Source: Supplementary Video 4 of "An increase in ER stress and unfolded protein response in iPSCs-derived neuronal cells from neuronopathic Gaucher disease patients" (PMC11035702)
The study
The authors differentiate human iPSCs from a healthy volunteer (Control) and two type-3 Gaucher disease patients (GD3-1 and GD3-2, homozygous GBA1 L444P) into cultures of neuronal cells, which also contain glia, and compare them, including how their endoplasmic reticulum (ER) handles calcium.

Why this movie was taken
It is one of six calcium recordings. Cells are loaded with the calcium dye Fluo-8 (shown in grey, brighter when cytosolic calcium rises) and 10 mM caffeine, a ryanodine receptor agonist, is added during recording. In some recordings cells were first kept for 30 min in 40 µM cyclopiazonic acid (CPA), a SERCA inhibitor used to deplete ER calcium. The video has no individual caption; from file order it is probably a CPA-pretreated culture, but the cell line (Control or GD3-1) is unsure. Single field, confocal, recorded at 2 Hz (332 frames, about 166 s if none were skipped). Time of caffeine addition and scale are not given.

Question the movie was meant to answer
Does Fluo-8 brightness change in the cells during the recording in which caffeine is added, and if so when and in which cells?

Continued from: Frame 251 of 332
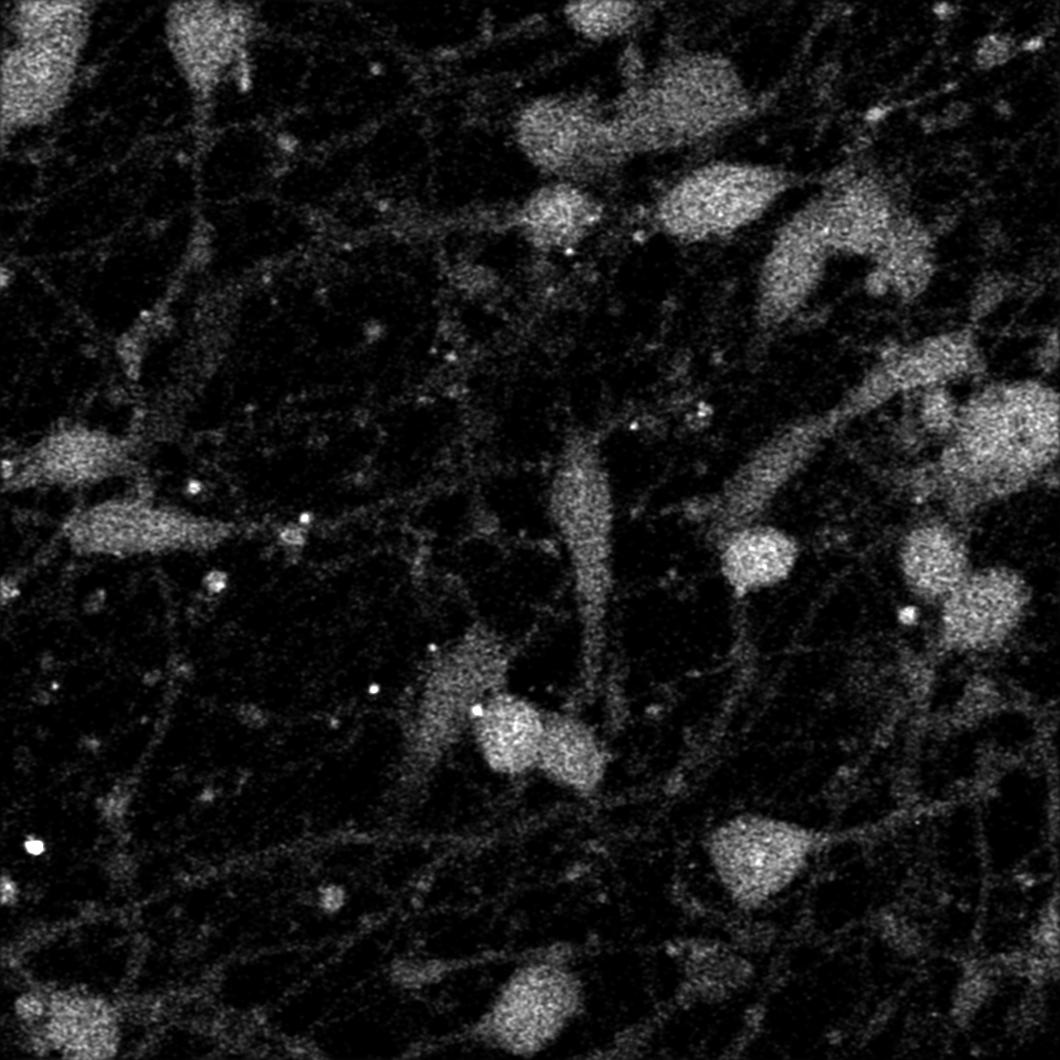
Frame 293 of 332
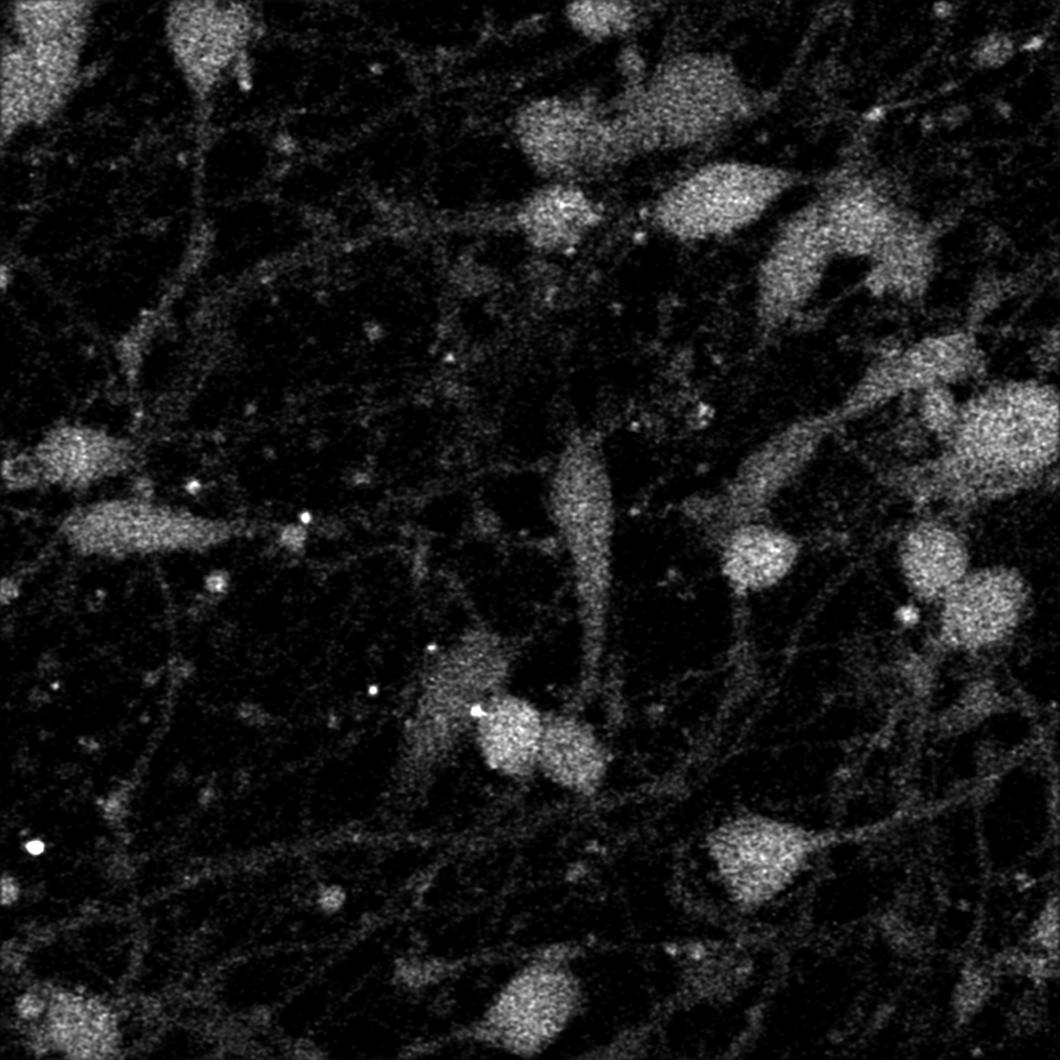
The small soma below the long spindle cell is still only partway through clearing its calcium, and two other cells show small new rises between about 125 and 146 s. Its Fluo-8 signal goes from about 46% to 38% above its start, still over half of its peak rise some 80 s after the peak. It looks similar to the paired somata nearby only because they are brighter at rest. A lingering inflow, or slow removal with SERCA blocked, would explain this.

The tapered cell at the opposite edge of the field, just below another soma, brightens by about 9% between roughly 128 and 138 s and then begins to fall, without moving; the soma next to it does not follow. The arch soma rises again by about 6% near 130 s, together with its process, so this is probably a weak second event in the same neuron. Both rises are small, but each is confined to one cell, which favours calcium over focus.

These faint, unsynchronised rises look like private activity. A response from filled stores should recruit most cells, as in two of the companion recordings. Most cells here have stayed silent, which fits CPA-emptied stores, but few functional ryanodine receptors would look the same.

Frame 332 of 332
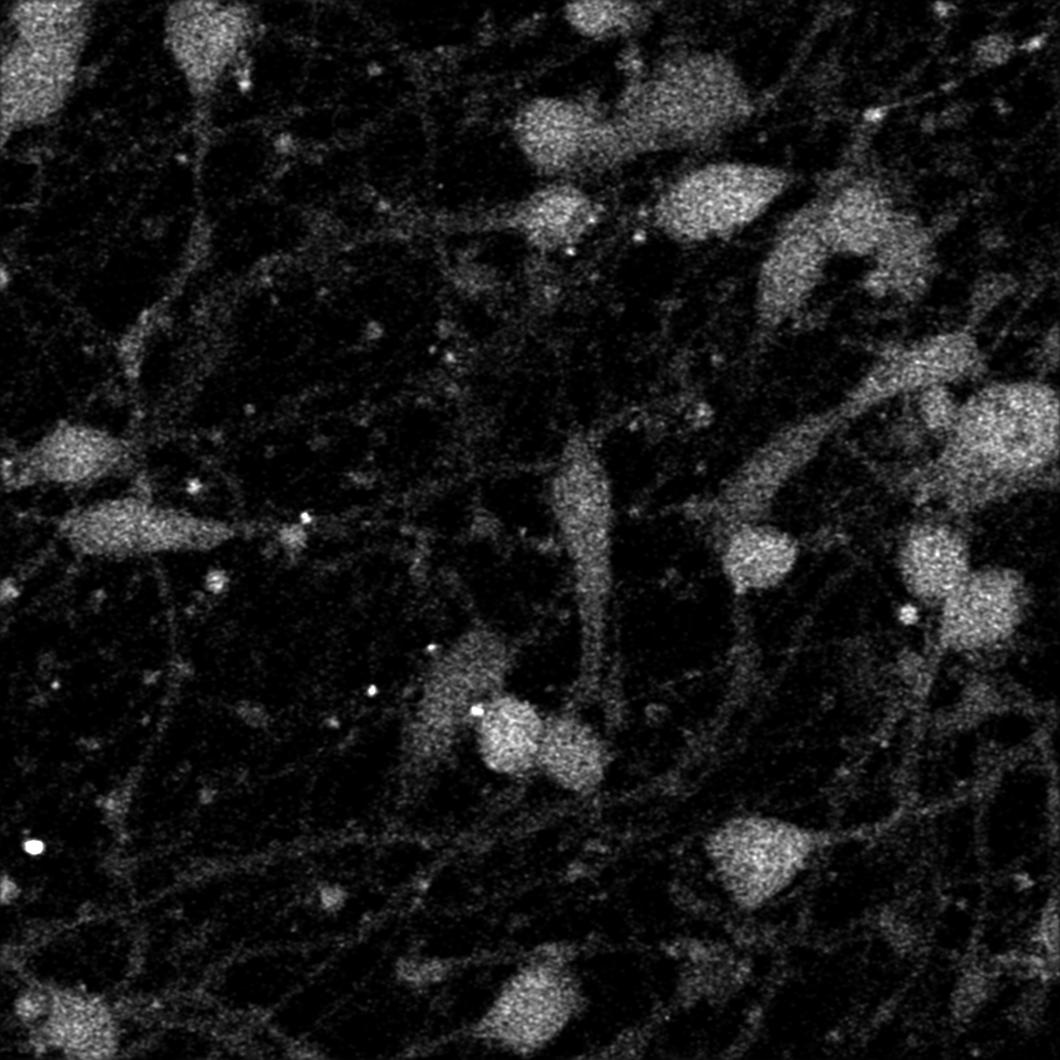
The culture does not end fully at rest: one cell is still raising its calcium as the recording stops. The rounded body at the small end of the dim two-lobed pair, above the lens-shaped soma, brightens from about 145 s and gains roughly 10% by the last frames, still climbing. Its larger partner does not join in, so these are probably two cells lying together. The upper of the paired somata also gains a few percent, which is near the limit of what focus drift could produce.

The soma below the long spindle cell continues to clear calcium, from about 38% to a little over 30% above its start, so entry and removal have not yet settled back. The tapered cell that rose earlier drifts back down, and the arch soma is within a few percent of its start.

Over the whole recording, two of about 25 somata rose by more than 20%, one from about 25 s and one from about 45 s, and a few others showed faint late rises. Their staggered timing suggests private activity, although weak caffeine responses in a few cells cannot be excluded. If the early jolt brought caffeine, the lack of shared release supports CPA-emptied ER stores. Few functional ryanodine receptors remain possible, and a matched recording without CPA would tell them apart.

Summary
In these cells, cytosolic calcium reflects entry and ER release balanced against removal by plasma-membrane pumps, exchangers and SERCA. Caffeine opens ryanodine receptors, so filled stores should release calcium in many cells; CPA blocks SERCA and lets the stores leak empty.

A brief jolt of the field at about 5 to 8 s probably marks caffeine addition. Most likely neurons and spindle-shaped cells then held their Fluo-8 level within a few percent for the whole 166 s, once general dimming of about 14% is allowed for. Two of about 25 somata rose strongly. The soma at the arch's shorter limb rose abruptly at 25 s together with its process, peaked about 90% up at 34 to 38 s, was still half up at 48 s and came within about 10% of its start by some 110 s. The soma below the long spindle cell crept up from about 45 s, peaked about 70% up at 65 to 70 s, then fell so slowly that it was still about 30% up at the end. Small late rises of about 10% came in a tapered cell (from 128 s) and in the smaller body of a two-lobed pair (from 145 s to the end). These staggered, private rises suggest spontaneous entry, firing or IP3-driven release. No shared release appeared.

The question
Fluo-8 brightness clearly changes in two somata: the arch soma (bright in frames 55 to 97) and the soma below the long spindle cell (at baseline in frame 55, bright in 167, still raised in 332). Two more change faintly near the end. The time of addition is not given, but the early jolt, seen also 5 to 14 s into the five companion recordings, makes 5 to 8 s likely. On that timing the two large rises start about 18 and 40 s after caffeine. In the two companion recordings with a culture-wide response (15 of 19 and 22 of 23 somata up by over 20%), cells start 1 to 19 s after the jolt. The arch soma could thus be a late responder and the second is probably too late, but neither can be assigned to the drug. The near-silence matches companion Videos 2 and 6 and is consistent with CPA-emptied stores, but also with few functional ryanodine receptors. Strong responses in Videos 3 and 5 and near-silence in 2, 4 and 6 would fit alternating untreated and CPA-treated cultures, which is a guess from file order; the movie itself cannot identify the cell line.

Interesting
First, the two responding somata clear calcium at very different speeds: the rise halves about 17 s after the peak in one and about 80 s after it in the other. This could mean different pump or mitochondrial capacity, or lasting store-operated entry. I am confident of the difference, not of its cause. Removing external calcium or blocking Orai channels during the slow decline would separate entry from poor clearance; a viability dye would test for stress.

Second, the arch soma's process rises with it, at least as early, whereas the slower soma's process and the spindle cell touching it show no rise above noise. The first event probably involves depolarisation along the whole neuron, the second a source confined to the soma, with moderate confidence. Tetrodotoxin and calcium-channel blockers would test this, and dye transfer would test coupling to the spindle cell.

Third, the large rounded soma at the field's edge holds a few small round dim patches in its Fluo-8 fill, in the same places at the start and end of the recording. They are therefore real structures, perhaps dye-excluding vacuoles, swollen lysosomes or nucleoli; which one is unknown. LAMP1 and nuclear staining in z-stacks, compared across cell lines, would tell.

